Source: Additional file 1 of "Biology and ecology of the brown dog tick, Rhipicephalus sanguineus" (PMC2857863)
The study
A review of how this tick lives on and off its main host, the domestic dog. It covers attachment, feeding, mating, egg laying, moulting and environmental influences, and is illustrated with the author's own pictures and videos. Larvae and nymphs feed, drop off the host and moult in hidden places; an engorged nymph moults into an adult.

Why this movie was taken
It illustrates the section on the moulting process. The caption says it shows a female during ecdysis, the shedding of the old integument (called the exuvia once shed). The caption calls the tick's body the idiosome. It is a single colour view of untreated ticks, with no fluorescent marker or stain mentioned; colours appear natural. Several ticks lie in the field on a pale background, and neither the caption nor any label says which one is the subject. Magnification, frame interval, duration and temperature are not given, and there is no scale bar or clock. The match to this caption rests on file order.

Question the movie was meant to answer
What movements, if any, does the body of a moulting tick make, and does the position of the old integument change?

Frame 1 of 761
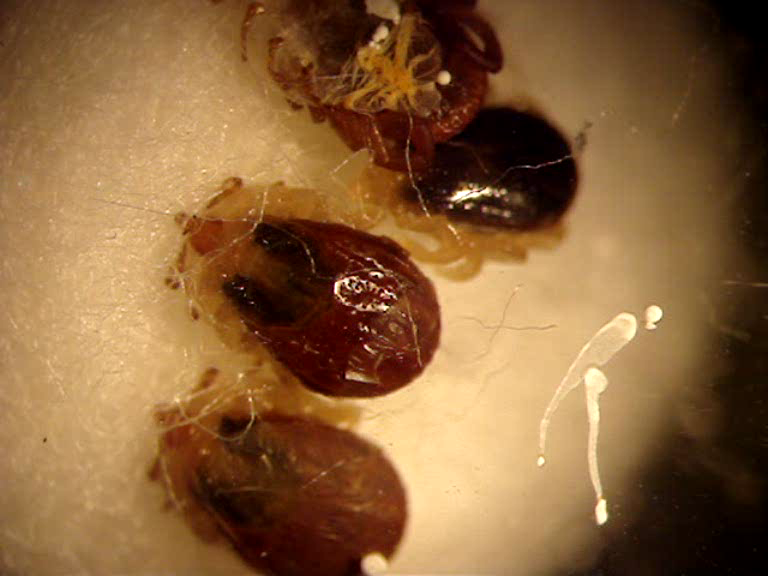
These are brown dog ticks at or near ecdysis, off the host, when an engorged nymph becomes an adult. In ixodid ticks, the epidermis detaches from the old cuticle (apolysis), secretes a larger, folded adult cuticle beneath it and partly digests the old one. The pharate adult must then split the remaining shell and free its mouthparts and eight legs while its new cuticle is still soft. Body-wall muscles probably supply the force by squeezing haemolymph, since arthropods commonly use hydrostatic pressure to moult. The movie asks whether the idiosome moves in this way and whether the old integument shifts with it.

The centrally placed tick seems to be in mid-transition. Small, thin brown legs surround its front end and are probably nymphal leg casings, while broader pale tissue along its flanks may be folded adult legs, not yet tanned. The paired dark patches are probably gut caeca holding digested blood, seen through pale cuticle. Its wrinkled, glossy rear could be old integument, but I cannot place the exuvia's edge. A neighbour has a dark body with pale legs, suggesting recent or imminent emergence. The chalky white deposits are probably guanine-rich excreta. One frame cannot show motion, or which tick is the captioned female.

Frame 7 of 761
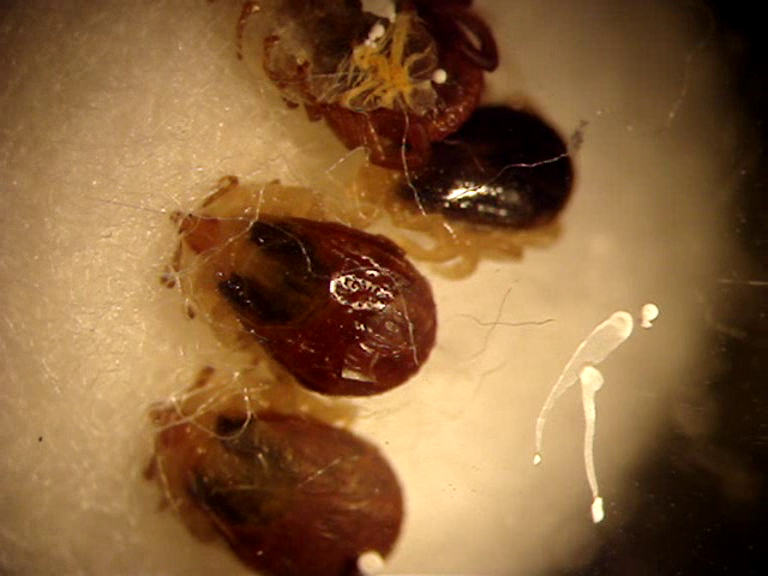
No tick visibly moves its body or legs in this short interval, and the old integument keeps its place. The central tick's idiosome and the deposits and fibres on the substrate shift together by the same small amount, so the field drifted rather than the animals. The central tick's glossy rear folds and dark gut lobes keep their spacing, and the dark neighbour's pale, curled legs hold their posture. Any muscular pumping is therefore either between strokes or too slow or weak to show over six frames; this pause does not argue against the hydrostatic idea.

The uppermost tick offers a possible later stage. A translucent shell with thin brown legs lies against a reddish, apparently tanned body, and is probably a nymphal exuvia. Fine pale threads inside it could be tracheal linings, which arthropods shed with the outer cuticle, although I cannot identify the yellow branching material.

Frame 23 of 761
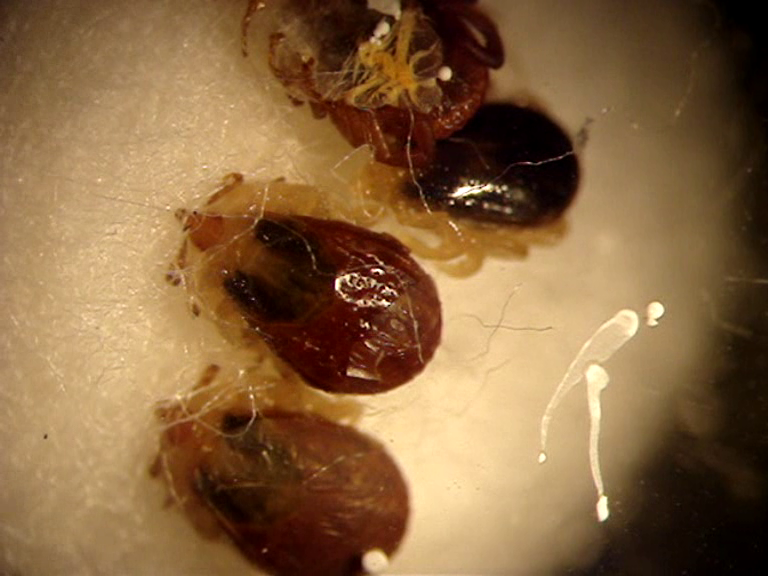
The ticks still show no ecdysial stroke. All four, the chalky deposits and a speck on the substrate shift together by a similar small amount, so the field moved, not the animals. Relative to each other, the central tick's front end, gut lobes and glossy rear folds keep their positions, with no sign that the idiosome lengthens or bulges or that old integument slides rearward. One loose fibre beside it does not follow the common shift, probably because it is free or at another depth, so it is no reference for tick movement.

The dark neighbour keeps its pale legs curled, and the uppermost tick and the shell against it hold their arrangement. If haemolymph pressure is working on the old cuticle, it is either steady or between pulses, or its effect is too small to see here. Visible gut lobes that neither shift nor change shape give no positive evidence of pumping, but with no known frame interval this quiet stretch cannot be called a true rest.

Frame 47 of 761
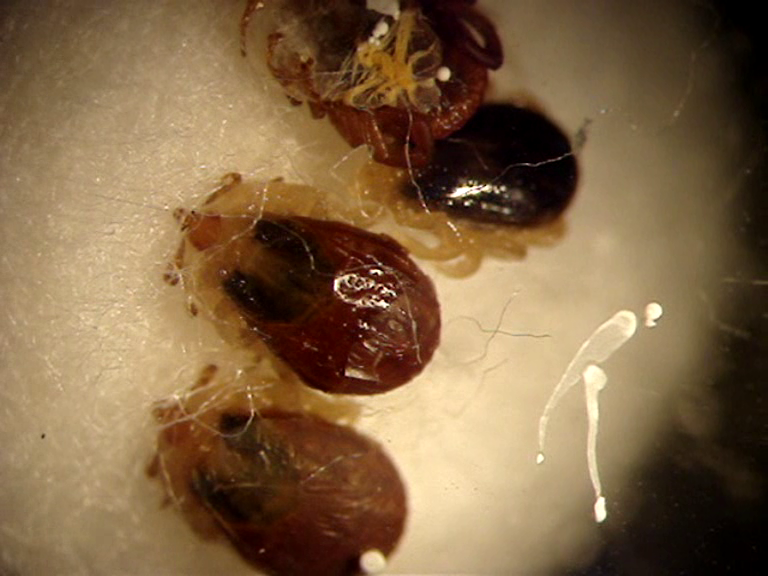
The central tick begins its first body movement, although ecdysis does not visibly advance. Once the drift shared with the substrate is discounted, its hind corner on the side away from the dark neighbour pushes outward by about 0.4% of body length, and the flank facing that neighbour draws slightly in. Its gut patches move tailward by a few tenths of a percent while the brown leg casings stay put. A body-wall contraction that drives haemolymph toward one side would do this, and so would a slight roll of the pharate adult in its shell; the surface view does not separate them. The creases on the rear have not moved.

The lowest tick is useful as a second case. Like the central one, it has small brown legs at its front, pale tissue along its flank and paired dark patches, so both are probably pharate adults at similar stages. Its rear margin holds its place here, so the movement belongs to one animal and not to the field.

In the central tick, an angular border separates the paler front, where the dark patches show, from the reddish rear. It may be the edge of the scutum, the stiff front shield. Nymphs and females both have a short one, so it identifies neither cuticle layer.

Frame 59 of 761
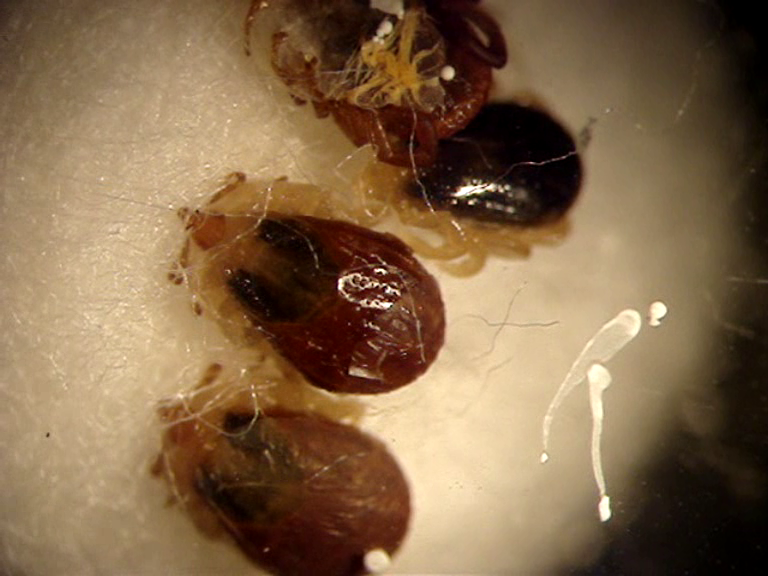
The central tick completes a small body stroke, although no leg unfolds. The highlights on its glossy rear rearrange quickly in the first half of this interval, while its hind corner keeps pushing outward, now about 0.6% of body length beyond where it started. The dark neighbour's equally glossy back shows no such switch, so the lamp is not the cause: the surface of the central tick has tilted or changed curvature. Probably body-wall muscles have moved haemolymph toward the hind corner, or the pharate adult has rolled slightly. Moulting isopods raise pulses of haemolymph pressure before the old cuticle splits (PMC6288263), and this could be the tick equivalent, though nothing here measures pressure.

The creases on the rear still hold their place, so the old integument does not yet slip. The brown leg casings are fixed as well, and only the loose fibre swings freely, probably in moving air.

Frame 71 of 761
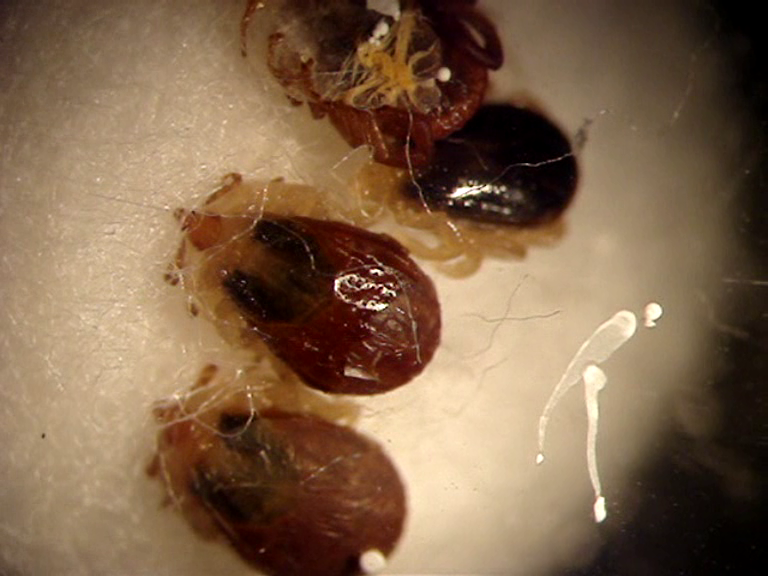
The central tick's stroke reaches its peak and starts to reverse. The hind corner stays at its outermost position and then stops advancing, while the flank facing the dark neighbour, which had drawn in, begins to move out again. The flank facing the lowest tick also starts to swell, so the displaced volume seems to travel round the body margin. Haemolymph pushed along under the cuticle by body-wall muscle would behave like this; a slow roll of the whole adult inside its shell remains possible.

The creases on the rear slip very slightly headward, by about 0.3% of body length, as if the loose surface were being dragged by the stroke. The brown leg casings and pale flank tissue keep their places, so no limb is being drawn visibly from its old sheath, and the uppermost tick's shell shows no movement of its own.

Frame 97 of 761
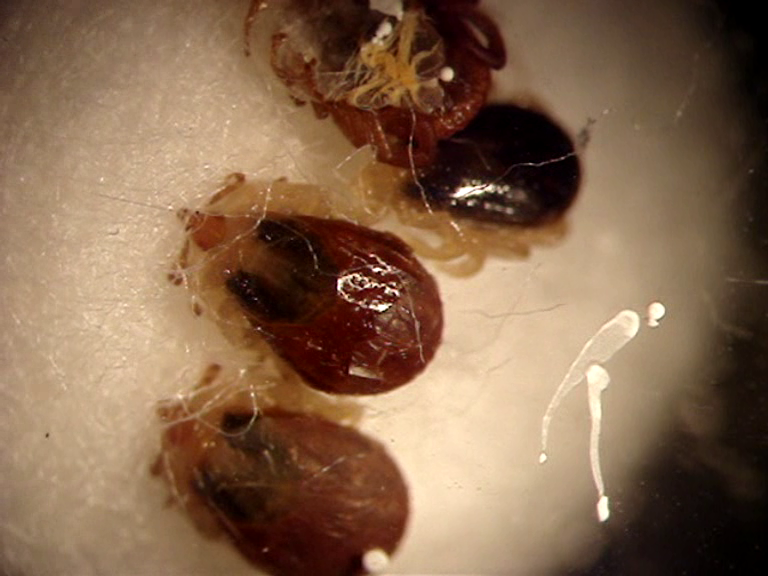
The central tick relaxes from its stroke, and its rear creases begin to move tailward. The hind corner draws back in by about 0.5% of body length while both flanks move out by a similar amount, so the bulge passes from the corner to the sides. The creases first slip a little headward, then reverse and end about half a percent of body length nearer the tail. The brown casings do not move, so the rear of the animal is shifting against an anchored front. No pale leg tissue leaves its casing. The lowest tick's rear margin draws slightly in.

The cuticle shows no visible tanning. The curled legs of the dark neighbour and the flank tissue of the two probable pharate adults stay equally pale. In other arthropods, cross-linking of cuticle proteins commonly darkens the cuticle over hours, so unchanged pallor would be expected if this interval is short and does not mean that hardening has stopped.

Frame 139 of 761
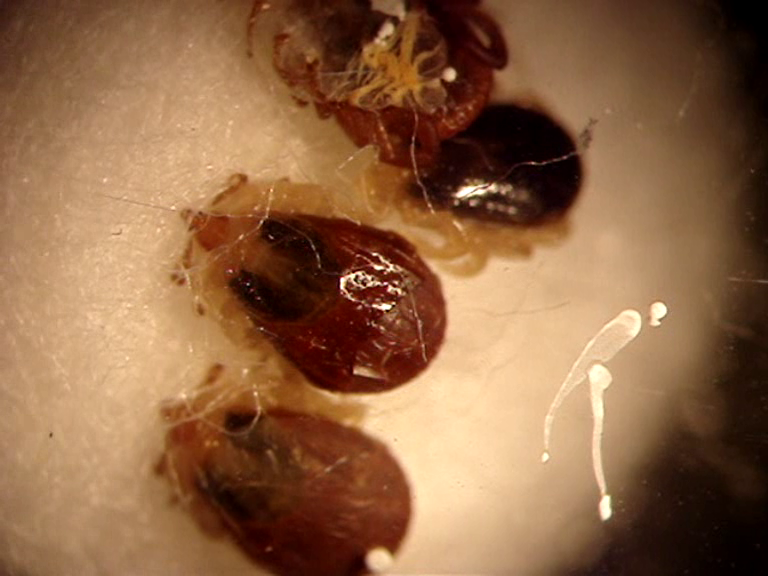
The central tick's old rear surface is visibly slipping tailward. Its creases and the bright facet beside them move 0.5 to 0.8% of body length toward the tail, while the brown leg casings and gut patches hold still and small bright spots farther forward on the same rear surface shift much less. The flank facing the dark neighbour swells outward by nearly 1% of body length and the hind corner draws in, so the creases slide while the body recovers from its stroke. The nymphal cuticle may be loose enough here to be dragged rearward by the adult beneath it. The creases may instead lie in a deeper layer, such as the folded new cuticle, moving under a shell that stays put; the exuvia's edge cannot be placed to decide.

The scene turns warmer over the same interval, so the deeper-looking cuticle is not evidence of tanning. The lowest tick's rear margin moves only slightly inward, no leg leaves its casing, and ecdysis has not reached emergence.

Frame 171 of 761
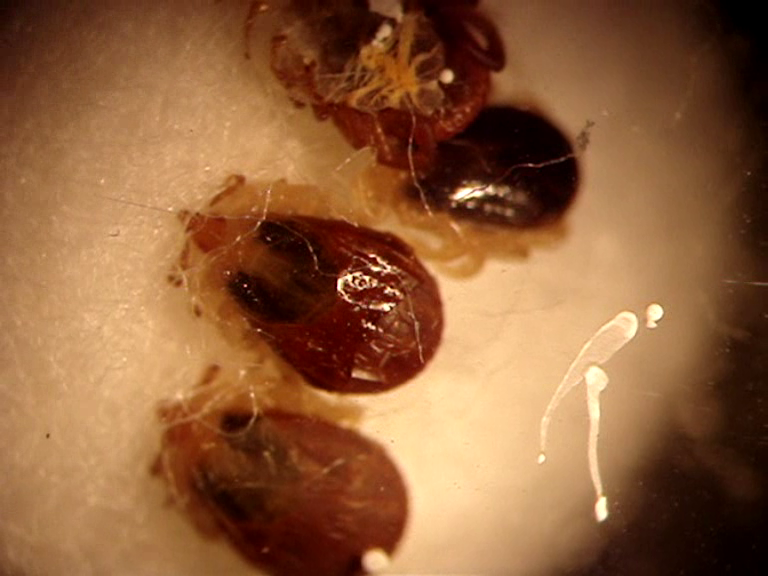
The central tick's rear creases keep slipping tailward, by another 0.7 to 0.9% of body length, which makes about 2% since the stroke peaked. The flank facing the dark neighbour reaches its fullest and stops swelling toward the end. The angular crease, the fold lines and the bright facet all move together, so this is real displacement of a surface layer and not a change of glare, and the dark neighbour's highlights keep their form under the same light.

The rear therefore advances in the recovery after a stroke, not during it. A loosened shell over an adult that alternately pushes and relaxes could creep this way, moving when grip on it eases. That mechanism is a guess. The brown casings and gut patches stay where they were, no pale leg emerges, and the lowest tick's margin is nearly still.

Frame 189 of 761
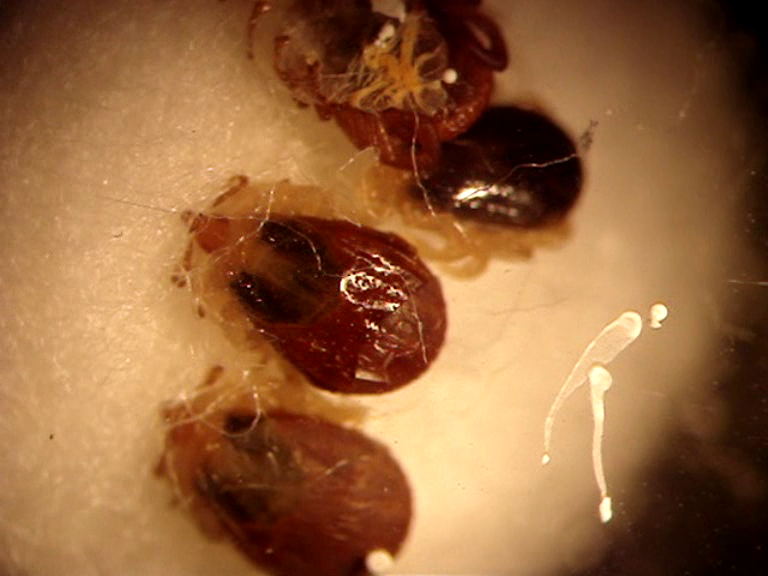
The central tick's rear comes to rest. Its creases have almost stopped slipping, with only the fold lines near the facet creeping a few tenths of a percent of body length farther, and they do not spring back to where they began. The flank facing the dark neighbour has begun to draw in very slightly. The creases have kept the ground gained after the stroke, so the shift looks like a ratchet and not a swing that returns to zero.

A rest between efforts is plausible, since the slide has ended while the animal's outline still changes slowly. Drying under the lamp could also loosen and pull the cuticle, but steady drying should not start and stop with the body's own movement.

The gut patches and brown leg casings hold their places, no leg emerges, and the lowest tick's rear margin stays almost still.

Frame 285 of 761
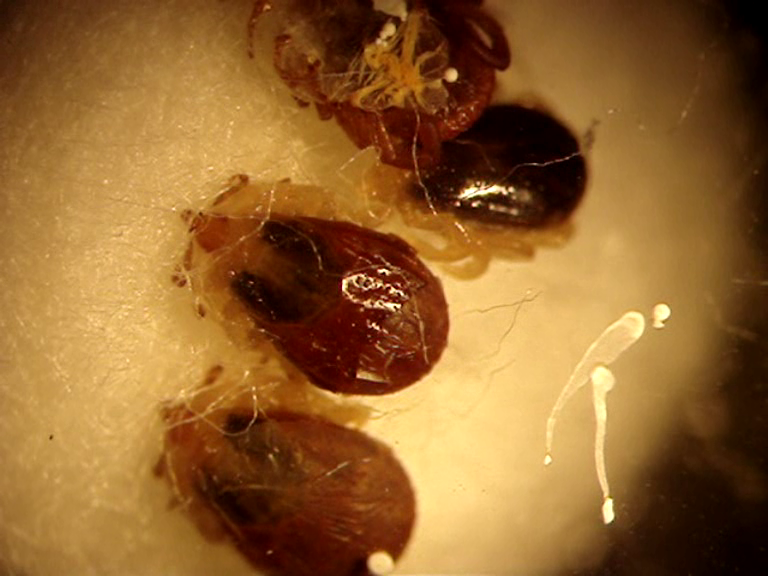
The central tick rests for most of this interval and then makes a second body stroke near the end. The creases stay where they had stopped while the flank facing the dark neighbour slowly draws in by nearly 1% of body length. Shortly before the last frame the glare on the rear switches abruptly to a new pattern, and the hind corner pushes outward by about 0.4%. The dark neighbour's highlights do not switch, so the yellower light cannot be the cause. The order matches the first stroke: near flank in, glare switch, hind corner out.

The lowest tick moves as well. Its rear margin swells outward by about 0.8% of its length, slowly and without a glare switch, so it has its own timing. The dark neighbour's rear margin also edges out, although refocusing may add to that. Gut patches and brown casings of the central tick hold still and no leg unfolds. Each pharate adult is probably working its body muscles on its own schedule.

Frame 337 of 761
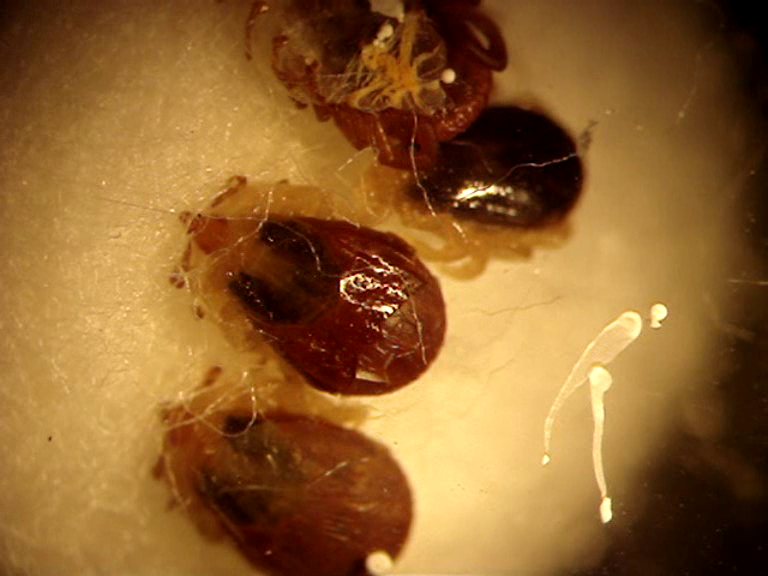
The central tick recovers from its second stroke, and its rear creases again slip tailward. They first give back a little ground, then reverse, ending 0.3 to 0.5% of body length nearer the tail than at the start. The hind corner draws in, the flank facing the lowest tick swells next, and the flank facing the dark neighbour moves out by about 0.8%. This is the same sequence as after the first stroke, so the movement is cyclic, and the displaced volume appears to travel round the margin from the hind corner. The light is steady meanwhile, which leaves the animal itself as the better explanation for its changing glare.

Haemolymph shunted by body-wall muscle, or a slow roll of the adult inside its shell, could each produce the cycle. The lowest tick's rear margin is drawing back in. Gut patches and brown casings hold, and no leg is withdrawn in either probable pharate adult.

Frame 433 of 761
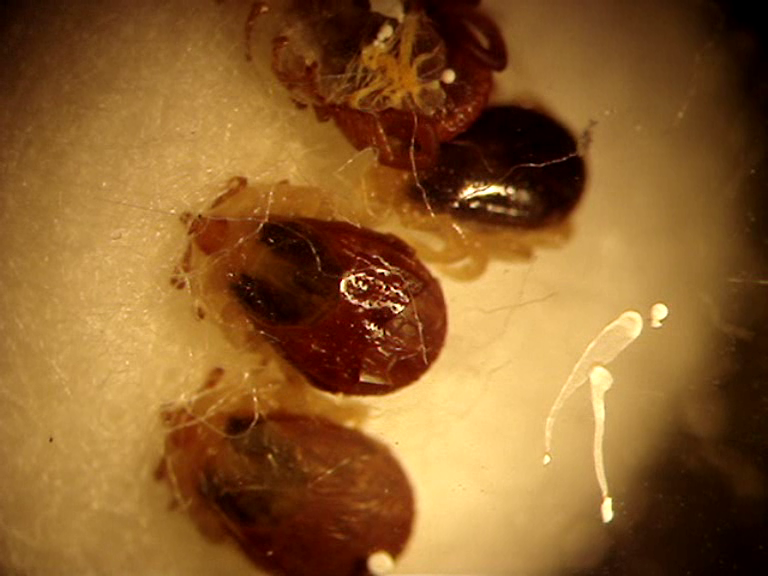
The central tick's rear creases slip tailward again, by 0.6 to 1.2% of body length, most of it in the first two thirds of the interval, and then hold. The flank facing the dark neighbour reaches its fullest early and afterwards draws slowly in, as it did after the first stroke. The second cluster of highlights spreads over the folds as they shift, so it reflects a moving surface. The brown casings do not follow, and the gut patches barely do, so the slip is confined to the rear.

The other animals are active too. The lowest tick's rear margin draws in and then swells again by about half a percent of its length. The dark neighbour's rear margin pushes outward by about 1% of its visible length while its pale legs stay curled, which shows that this tick is either swelling or shifting slightly. The reddish, leg-like part of the uppermost tick keeps its shape, so I have no evidence of leg movement there.

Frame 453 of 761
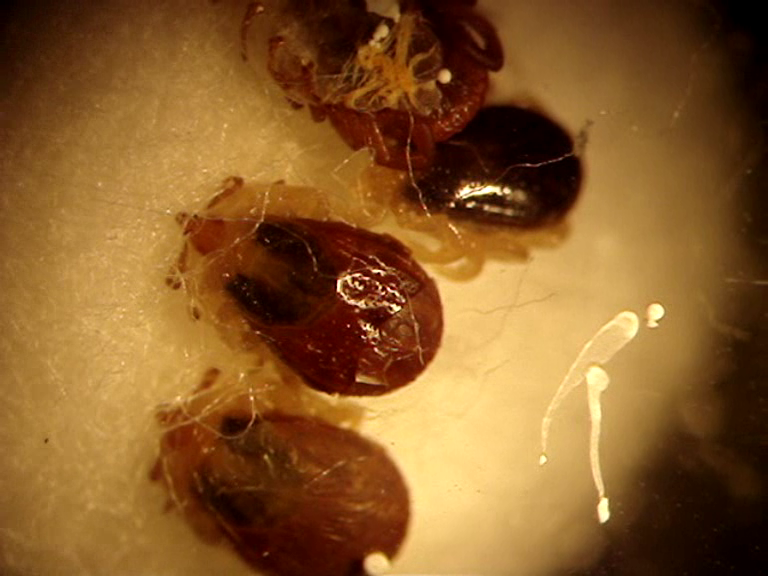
The central tick is resting between strokes. Its creases and bright facet move by no more than about 0.1% of body length and its glare keeps its pattern, so the tailward slip has paused with its gains kept. The flank facing the dark neighbour is drawing in very slowly. Gut patches and brown casings stay in place and no pale leg is withdrawn.

The lowest tick's rear margin has started to draw in while the dark neighbour's continues to push outward, so the three animals are out of step. A shared disturbance, such as a tilt of the substrate, should move them together. Independent muscle activity in each tick is more likely.

The uppermost tick's reddish, leg-like part keeps its outline, so it gives no sign of flexing.

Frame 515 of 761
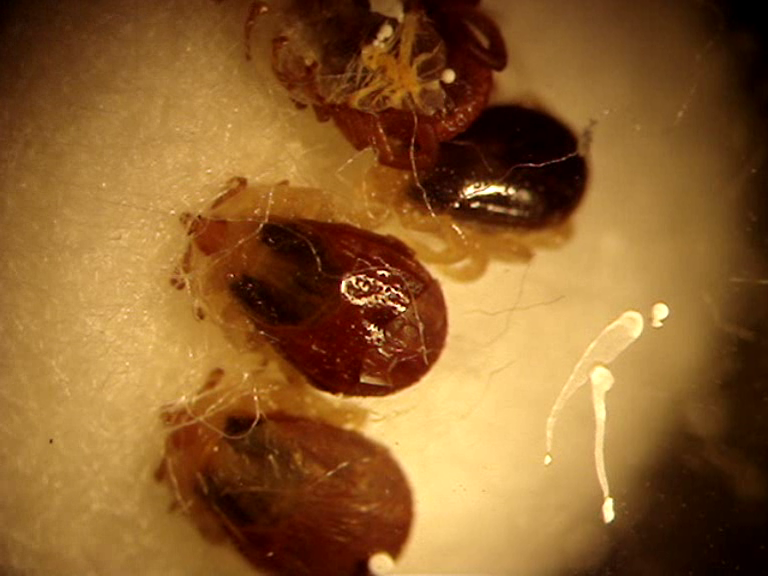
The central tick stays in the quiet part of its cycle. The creases hold their new position to within about 0.2% of body length and the glare keeps essentially the same pattern, while the flank facing the dark neighbour draws in steadily by about half a percent. The same slow drawing-in came before the second stroke, so it may be the body refilling or taking up slack before another push. The brown casings hold and the gut patches hardly move.

The lowest tick's rear margin draws in by about half a percent of its length, and the dark neighbour's creeps a little farther out. Both are slow changes with no sudden switch.

The uppermost tick's leg-like part is unchanged. The dark neighbour's pale legs stay curled. Many arachnids use haemolymph pressure to help extend their legs, so whatever is enlarging its rear outline is not visibly unfolding its limbs.

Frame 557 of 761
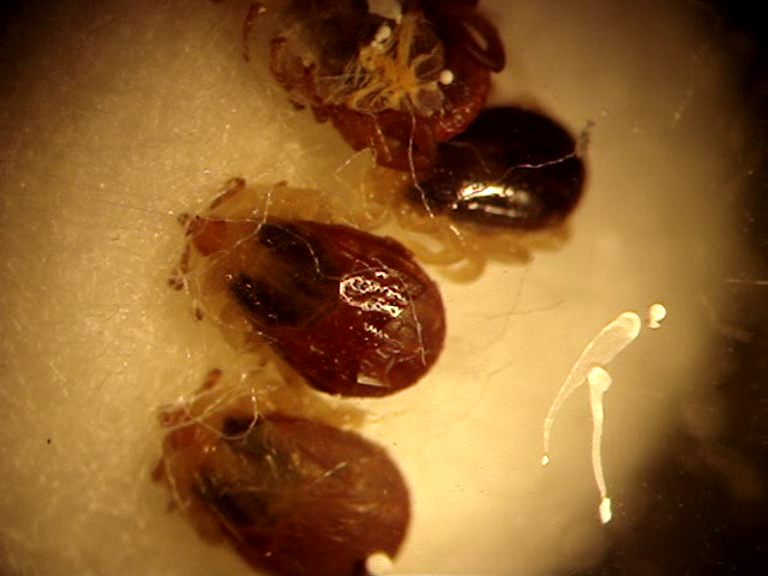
The central tick makes a third body stroke, the sharpest so far. Late in the interval its glare switches within a few frames: the second cluster fades and the ring extends along the folds. The hind corner pushes outward by nearly half a percent of body length just as the flank facing the dark neighbour reaches its innermost position. The dark neighbour's highlights show no matching switch, so light and focus do not explain it. Probably a brief body-wall contraction has moved haemolymph toward the hind corner, tilting the glossy cuticle; a quick roll of the adult would look similar.

During the stroke the creases slip slightly headward, as they did in earlier strokes, so the push itself does not drive the old surface toward the tail. Brown casings stay put, the lowest tick's rear margin holds its drawn-in position, and the neighbour's pale legs remain curled.

